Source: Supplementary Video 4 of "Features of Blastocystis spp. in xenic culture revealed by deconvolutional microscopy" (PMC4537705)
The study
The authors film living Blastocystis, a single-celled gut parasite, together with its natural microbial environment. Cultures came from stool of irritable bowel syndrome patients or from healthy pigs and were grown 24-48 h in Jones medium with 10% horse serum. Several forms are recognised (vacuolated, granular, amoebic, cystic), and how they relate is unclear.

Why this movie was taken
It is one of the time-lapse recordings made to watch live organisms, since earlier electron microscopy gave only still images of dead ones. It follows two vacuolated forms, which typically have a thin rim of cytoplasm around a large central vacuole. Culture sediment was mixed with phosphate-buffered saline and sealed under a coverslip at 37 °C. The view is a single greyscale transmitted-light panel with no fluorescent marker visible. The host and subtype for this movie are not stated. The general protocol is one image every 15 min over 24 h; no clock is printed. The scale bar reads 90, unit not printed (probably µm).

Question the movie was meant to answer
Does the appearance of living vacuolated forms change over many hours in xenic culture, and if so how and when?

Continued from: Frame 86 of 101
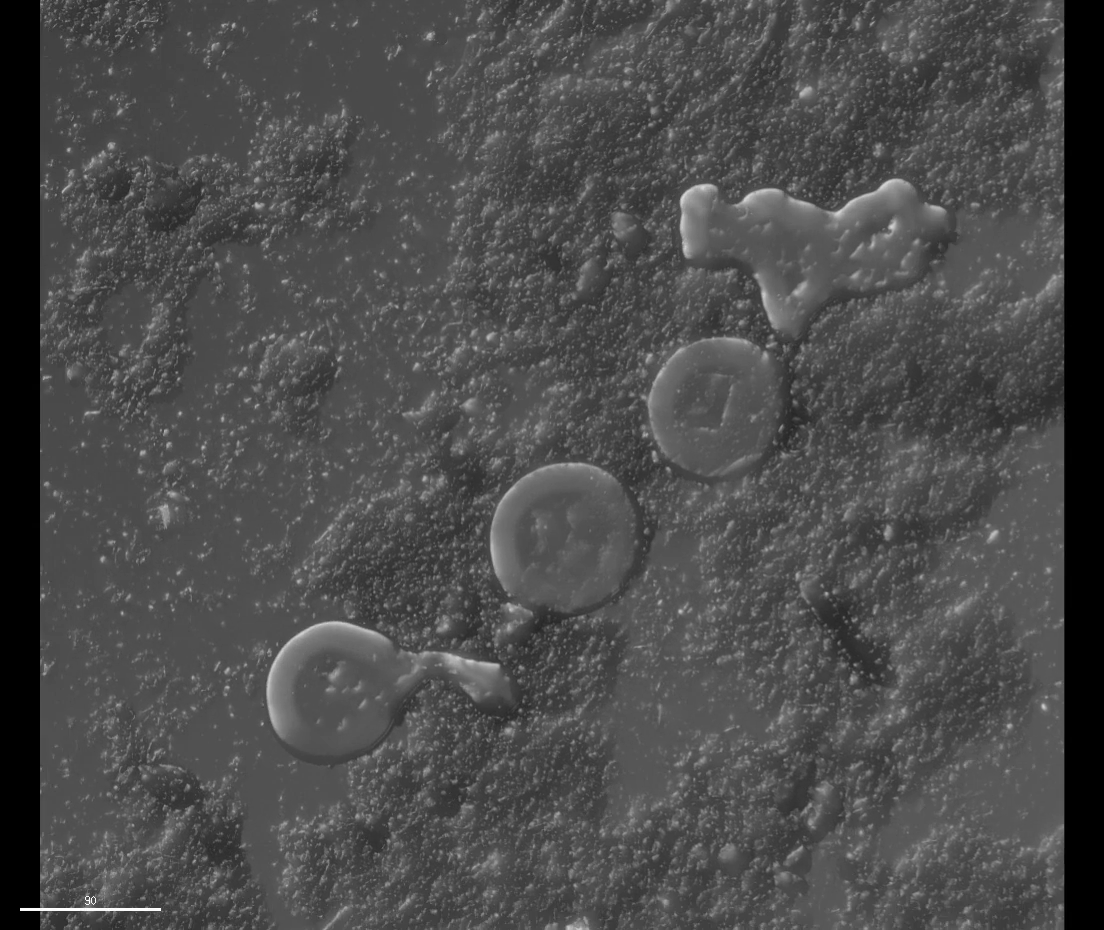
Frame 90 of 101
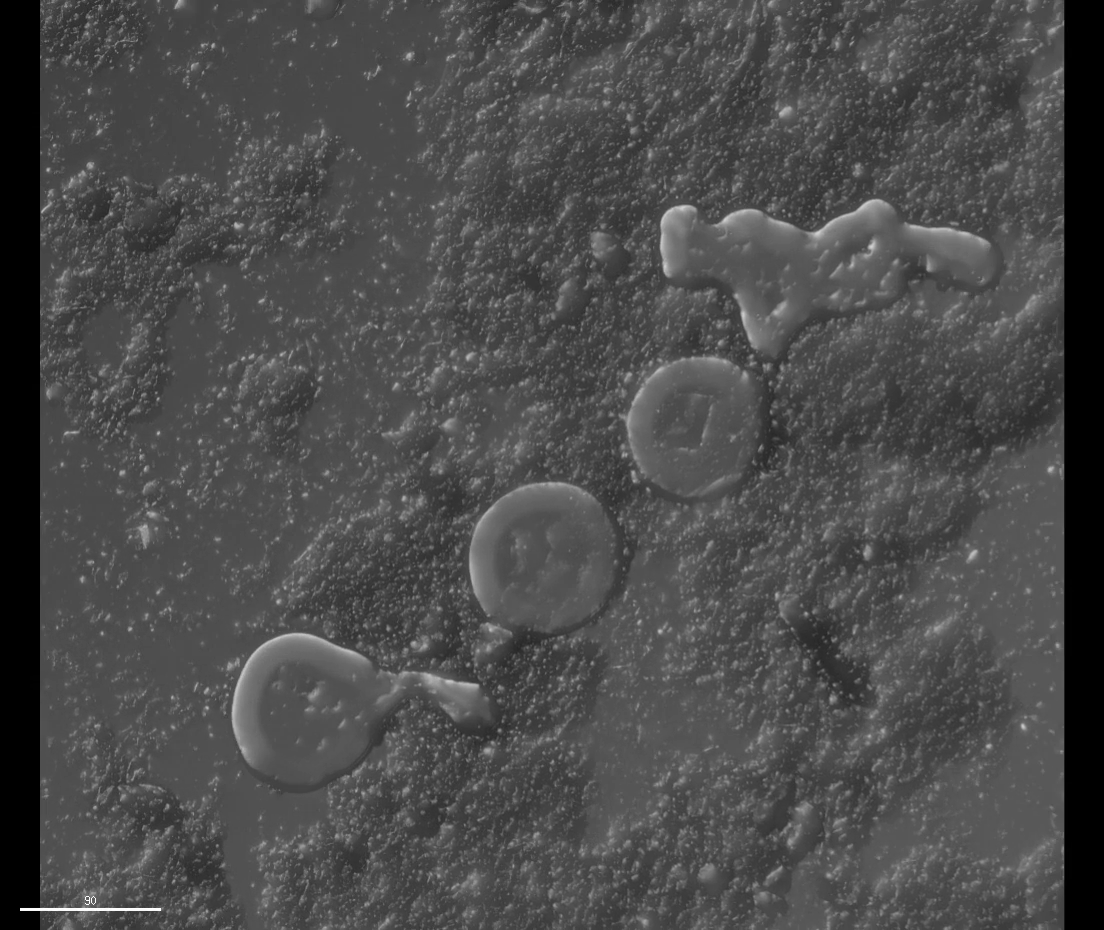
The body beside the upper *Blastocystis* now channels its spreading into one finger, probably because internal pressure is venting where its surface skin or the bacterial mat yields most easily. Over about an hour, if the 15-min interval holds, a small knob on the lobe facing the clearing lengthens by roughly half the upper cell's width, fastest at first and then slowing. The hammerhead, other knobs and tapered end stay put. The finger is smooth while the older lobes stay pitted, as expected if fluid material pushes into fresh surface and leaves thinner or stiffer areas behind. Slowing fits falling pressure; an amoeboid pseudopod is still possible, but again nothing retracts.

The detached bulb from the lower cell widens by about another tenth into open fluid, and its arm stays anchored with little thinning, so water uptake or flattening still fits.

Both parent cells keep their diameters. The upper cell's angular central mark sharpens slightly, consistent with a sagging or folded surface.

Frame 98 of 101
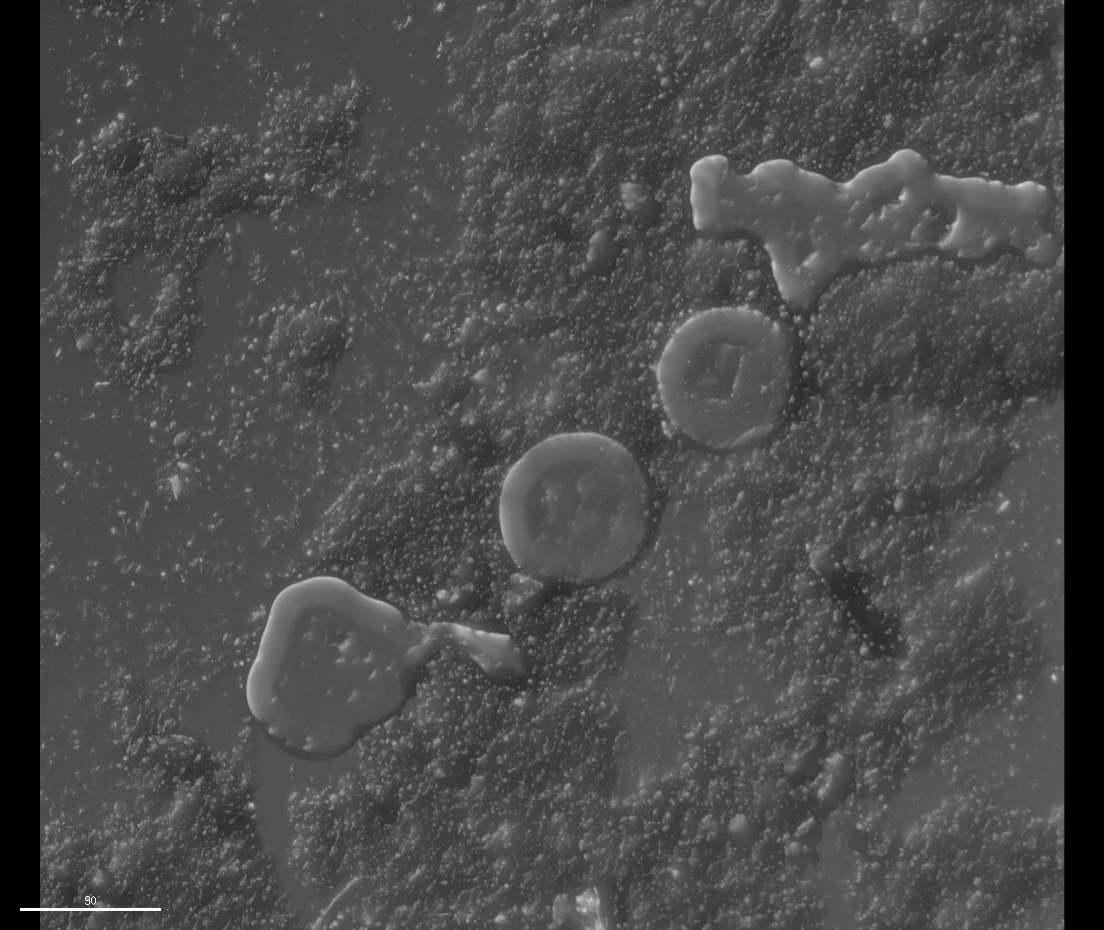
The finger from the body beside the upper *Blastocystis* now fills out sideways more than it lengthens, probably because soft material still enters it while its tip meets more resistance. Over about 2 h, if the 15-min interval holds, it widens early, nearly closing the gap beside the older pitted lobe and leaving a ragged hollow at their junction. Small knobs then form at its far end. Continued filling means that the slowing I attributed to falling pressure was at least partly a change in direction. The hammerhead and tapered end stay put, so amoeboid crawling gains no support, though pseudopod-like spreading remains possible.

The detached bulb from the lower cell also keeps enlarging into open fluid, but turns from rounded to angular with blunt corners. Its edge is probably pinned in places, or its skin yields unevenly; uniform swelling alone would keep it round.

Both parent cells keep their diameters and central markings, without dividing or collapsing.

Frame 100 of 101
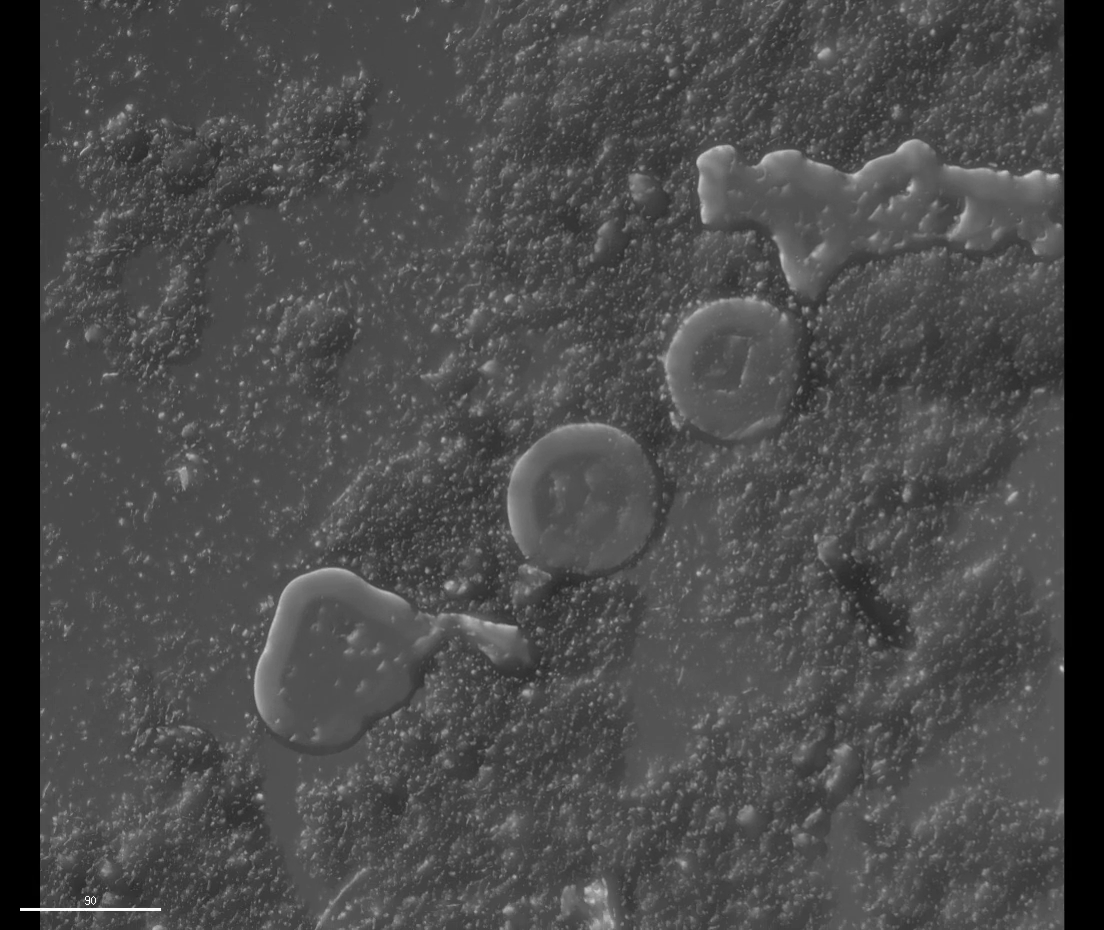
Little changes over this interval, about 30 min if the 15-min spacing holds, but the detached bulb from the lower *Blastocystis* is still relaxing its shape. Its lower margin bulges slightly into open fluid and the blunt corner there becomes rounder, while its waist and free end stay fixed. Part of the edge I described as pinned has therefore probably yielded, letting surface tension and remaining internal pressure smooth it. This still needs no supply from the cell, because the gap to the rim stub remains open.

The body beside the upper cell keeps its hammerhead, tapered end and ragged hollow, so its spreading has slowed or paused there. Drift of the whole field carries the finger's tip out of view, so any further advance cannot be judged.

Both parent cells keep their smooth outlines, diameters and central markings. They have outlasted the extrusion as intact shapes, but nothing here shows whether they are still metabolically active.

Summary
In vacuolated *Blastocystis*, a large central vacuole presses the cytoplasm into a thin rim, so water balance and the strength of that rim largely set the cell's form. Times assume 15-min frames. Over about 0–8.5 h (frames 1–35), both cells cleared from granular to smooth-bodied, the upper one first, while the lower cell's central body expanded inside a nearly fixed outline. Vacuole spreading is probable, although dissolving contents or flattening would look similar. From about 8.5 h they stayed smooth and widened, slowly at first and then faster from about 10.5 h. Soft bodies then appeared: one beside the upper cell at about 13 h (frame 53), with no visible neck but just as that cell's widening nearly stopped, and one from the lower cell at about 15 h (frame 60), soon on a stalk. The lower body's link broke by about 19 h (frame 77), yet its bulb kept enlarging. The upper body grew lobes and a long finger until about 24 h. By frame 100 (about 25 h), both parent cells kept rounded, wider outlines with weaker edge relief. I saw no division or conversion to a recognised form, and viability is unknown.

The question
Partly. Appearance clearly changes: the interiors clear early (frames 1, 14, 22, 35), an accelerating widening follows (42–54), and irregular bodies appear late and spread (53–100). The lower body joins its cell by a stalk (61–76); the upper body's origin was not seen directly, but its cell's stalled widening and falling relief point to that cell. The cause remains open, because dilution in saline, ageing under a sealed coverslip, bacterial products and death could all contribute. The irregular bodies may resemble amoebic forms, but each parent cell remained beside its body, so I cannot call this a vacuolated-to-amoebic transition. In axenic isolates of two subtypes, forms with prominent pseudopodia were found only among non-viable cells (PMC4664278), so shape alone is no sign of life here. Two cells, no viability marker and no printed clock limit timing and generality.

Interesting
1. The lower body kept growing after its visible link broke (frames 77–98). It may be a sealed compartment taking up water, or material flattening in a thinning gap. I am confident of the areal growth, not its cause. Membrane and DNA dyes, z-stacks and altered osmolarity would help separate these, and show whether it contains a nucleus.

2. The upper body spread by lobes and one finger without clear retraction (frames 72–98). Pressure-driven spreading seems likelier than crawling, with moderate confidence. Gas is not fully excluded, since a confined, pinned bubble can also finger. Actin inhibitors, a deeper chamber and refractive-index imaging could test this.

3. Each parent cell's edge relief began to fall when its own body appeared, at about 13 h in the upper cell and 15 h in the lower, and dropped by about half by frame 78 while widening slowed. The upper cell's widening stalled while the lower cell's did not, and distant mats did not visibly spread, so coverslip compression alone is a poor explanation. Loss of contents is likelier, with moderate confidence: relief is not thickness, the lower cell's kept falling after its link broke, and the upper cell's partly recovered by frame 100. Both outlines widened by roughly 30% in all. Three-dimensional volume measurements, fixed spacers and a viability dye would test this.

